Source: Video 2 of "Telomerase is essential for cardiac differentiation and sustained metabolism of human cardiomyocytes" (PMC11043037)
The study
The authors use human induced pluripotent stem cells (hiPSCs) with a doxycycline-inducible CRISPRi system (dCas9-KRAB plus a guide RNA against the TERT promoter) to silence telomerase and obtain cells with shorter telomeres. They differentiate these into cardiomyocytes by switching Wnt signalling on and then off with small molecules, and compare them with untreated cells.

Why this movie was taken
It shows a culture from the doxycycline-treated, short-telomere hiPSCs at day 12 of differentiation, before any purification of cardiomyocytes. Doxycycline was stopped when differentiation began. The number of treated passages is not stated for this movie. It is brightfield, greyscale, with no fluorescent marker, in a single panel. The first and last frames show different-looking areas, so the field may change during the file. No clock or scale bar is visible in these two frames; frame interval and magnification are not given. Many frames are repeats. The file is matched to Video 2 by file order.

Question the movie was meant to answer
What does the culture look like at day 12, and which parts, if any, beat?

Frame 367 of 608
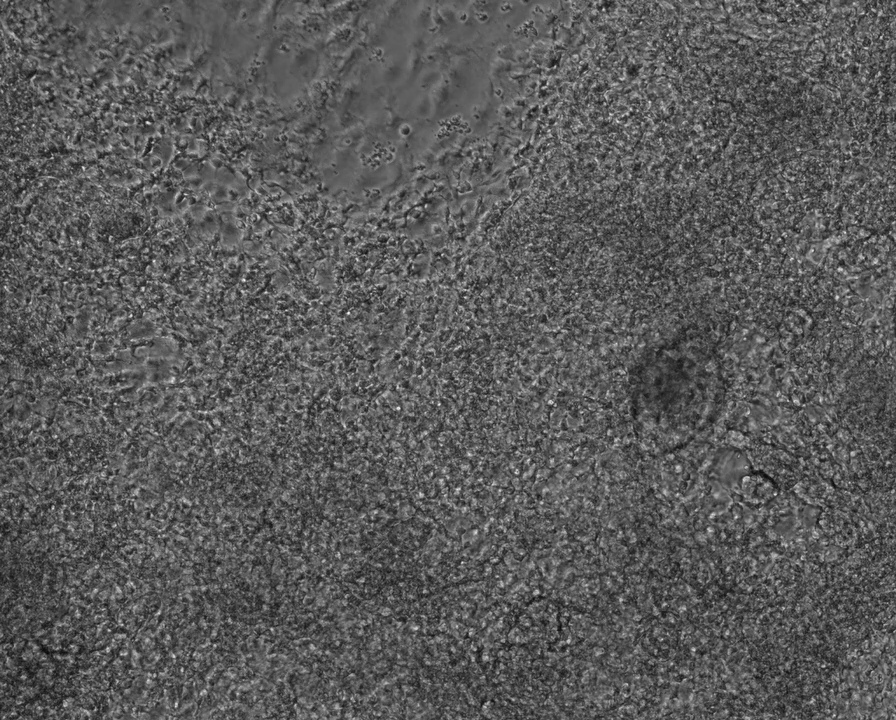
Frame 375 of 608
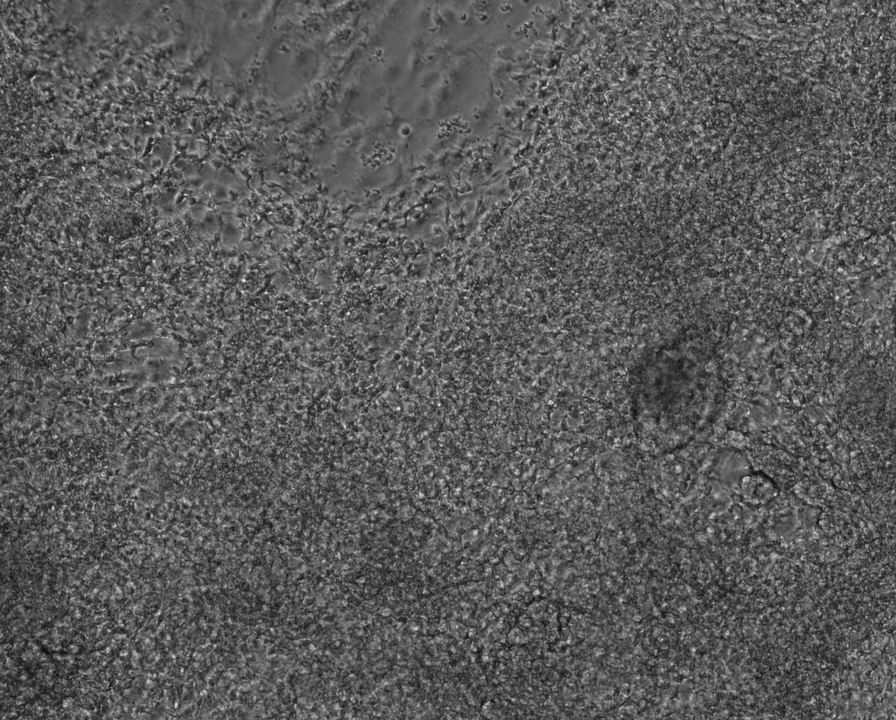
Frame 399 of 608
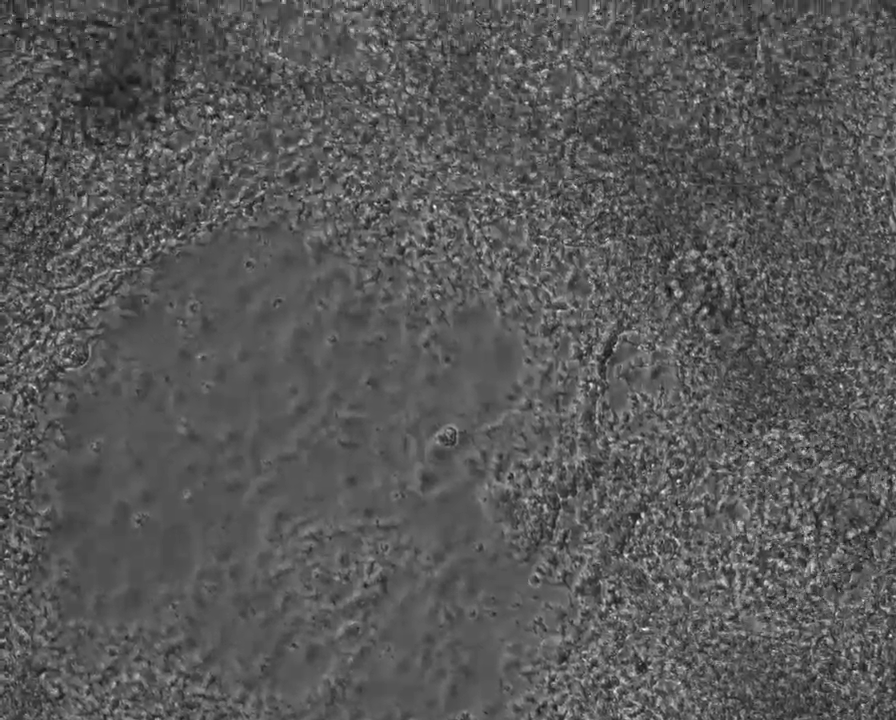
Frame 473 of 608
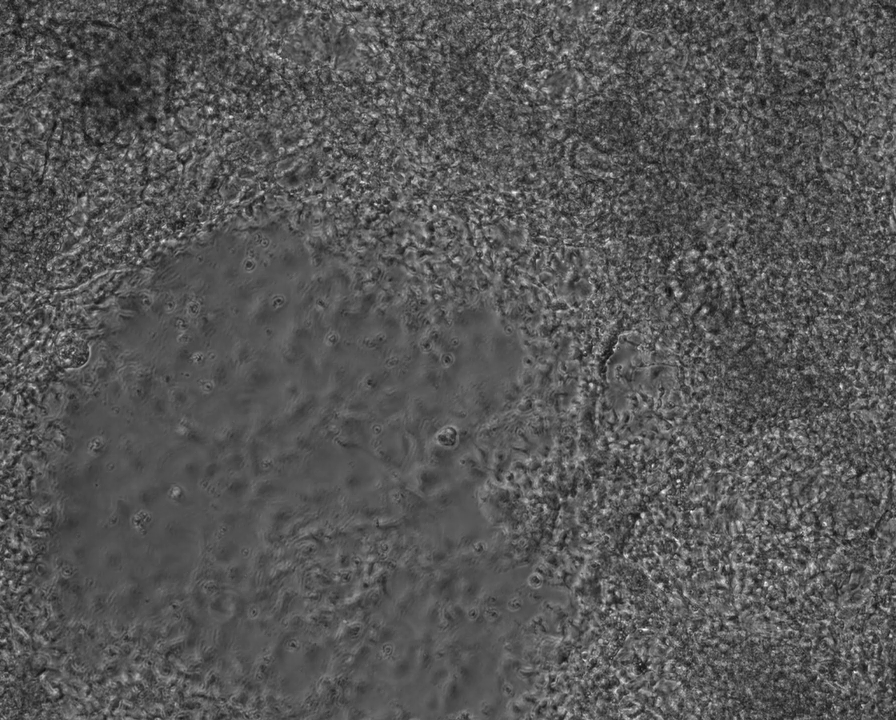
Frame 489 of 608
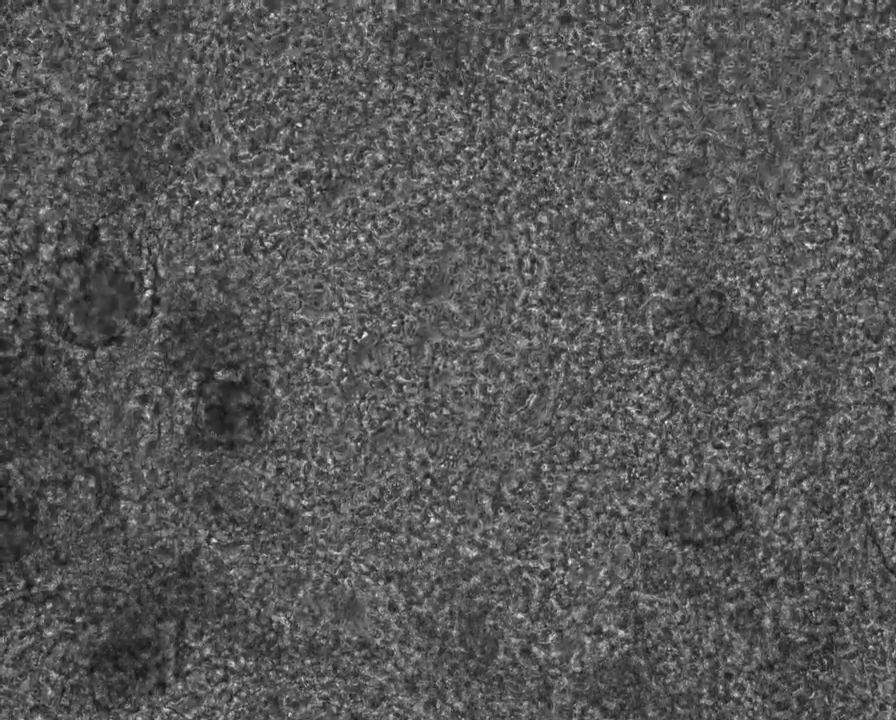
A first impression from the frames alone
A flat patch follows a mound by about ten frames on two successive beats. Seen: the mound contracts near 323 and 379, and the patch about ten frames later each time. The patch contracts again near 444, about 55 frames after its previous beat. This is the most regular pairing in the movie and contrasts with the drifting islands. Inference: slow conduction along a tortuous path around the clearing, or two weakly coupled oscillators locked with a lag. Only two mound-patch pairs are seen, the second partly blurred by field movement, so two independent pacemakers with similar rates remain possible.

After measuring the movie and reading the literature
Two beating islands keep a lag, seen twice
In a poorly differentiated human heart-cell culture, one flat beating island contracted about nine frames after a neighbouring one on both of the two beats that could be paired, which is too few to tell whether one triggers the other or the two simply beat at similar rates.

What is missing comes first: many beats of both islands in one fixed field, and pacing or cutting. Neither can be had from this file, so the cause is untested.

The culture comes from short-telomere stem cells and holds scattered beating islands in a largely quiet layer. The first reader noticed a flat patch contracting about ten frames after a mound, twice. I re-measured it with registered local displacement, corrected for stage motion.

The timing is real in 2 of 2 pairable beats. The mound starts between 321 and 323 and between 377 and 379, with similar motion each time. The patch rises at about 331-335, 387-389 and 443-445. Intervals are about 57 and 55-56; lags about 10.5 and 8.5, with sampling error of about two frames per onset. The second mound beat occurs as the stage starts moving but reproduces the first, so it is not blur.

The geography was wrong. The 596-pixel stage shift shows both islands on the right side of the clearing with cell layer between them. No route around the clearing is needed.

Does the mound trigger the patch? The movie cannot say. Simulated independent islands repeat a lag within two frames in 8-25% of cases, and within four in 15-46%, depending on the spread of periods. The match is therefore neither rare nor automatic, and this pair was chosen for its regularity. Against a simple front, an island at the right edge, roughly between the two, fires after both, and was at rest when a locked rhythm predicts contraction (one beat). The left-edge island has an interval of at least 58 frames, against about 56 for the patch, a difference close to sampling error. In another field one island repeats at 60 frames and one shows no beat for over 70. I put separate oscillators at about 50%, slow conduction and weak coupling at about 22% each.

In the reversed-telomere movie two groups show lags of 2, 4 and 6 frames over three beats, apparent drift that two beats would have hidden. The long-telomere layer contracts nearly as one. With one movie per condition, none of this can be tied to telomeres.

The paper reports a mixed cell population (Fig 4) and normal Connexin43 in densely seeded cardiomyocytes, but no island timing. Delay and unstable synchrony across non-muscle cells are known from fibroblast-bridged cardiomyocytes (PMC3123623). This is a small, ordinary instance with too few beats to decide.

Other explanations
1. Slow or winding conduction from mound to patch, about 22%. For: same order in 2 of 2 beats; a small area at (480,660) fires at 327, between them. Against: that area lies away from the patch; the right-edge island fires last; the layer between shows only weak motion that follows its neighbours, which may be passive pulling. An out-of-frame or non-contracting path is not excluded.
2. Weakly coupled oscillators held at a lag, about 22%. Predicts the same two beats. Against: the right-edge island is not locked (1 beat); other evidence is near sampling error.
3. Common driver outside the field, about 4%. Untested.
4. Artefact, about 2%. Beat 1 controls 0.0 px; beat 2 stage-corrected controls stay below the patch signal; beat-2 mound motion reproduces beat 1. Repeated frames blur timing by about 2 frames.

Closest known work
PMC3123623 (opened by passages) is the nearest: cardiomyocytes joined through fibroblasts synchronise with added delay (0.7-6 ms through one fibroblast, 11 ms through two) and can lose synchrony. Same: heart cells linked across non-muscle cells, delay, unstable synchrony. Differs: single-cell chip, electrical recording, millisecond delays.
PMC8178324 (search opening only): synchronised intervals in mouse and hES-derived cardiomyocyte clusters. PMC12900431 (search opening only): phase resetting of hiPSC-CM spheroids.
Left as new: only this instance, 2 paired beats in one dish. My searches returned no paper on lagged island pairs in such cultures.

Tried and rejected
- First automatic island finder was dominated by frame-edge noise and repeated frames; rebuilt with a floor.
- Patch residual at 291-303 as sign of an earlier beat: the mound and strip settle similarly after the stage stop.
- Area at (700,310), active at 433, as relay: one event only.
- My earlier reading that the upper-left island did not beat near 389: weakened; it is newly in view with small motion. Left-edge interval restated from 60 to at least 58.
- Video 3 first field for lag constancy: peak lists too irregular.
- Seconds or speed: no clock or scale.

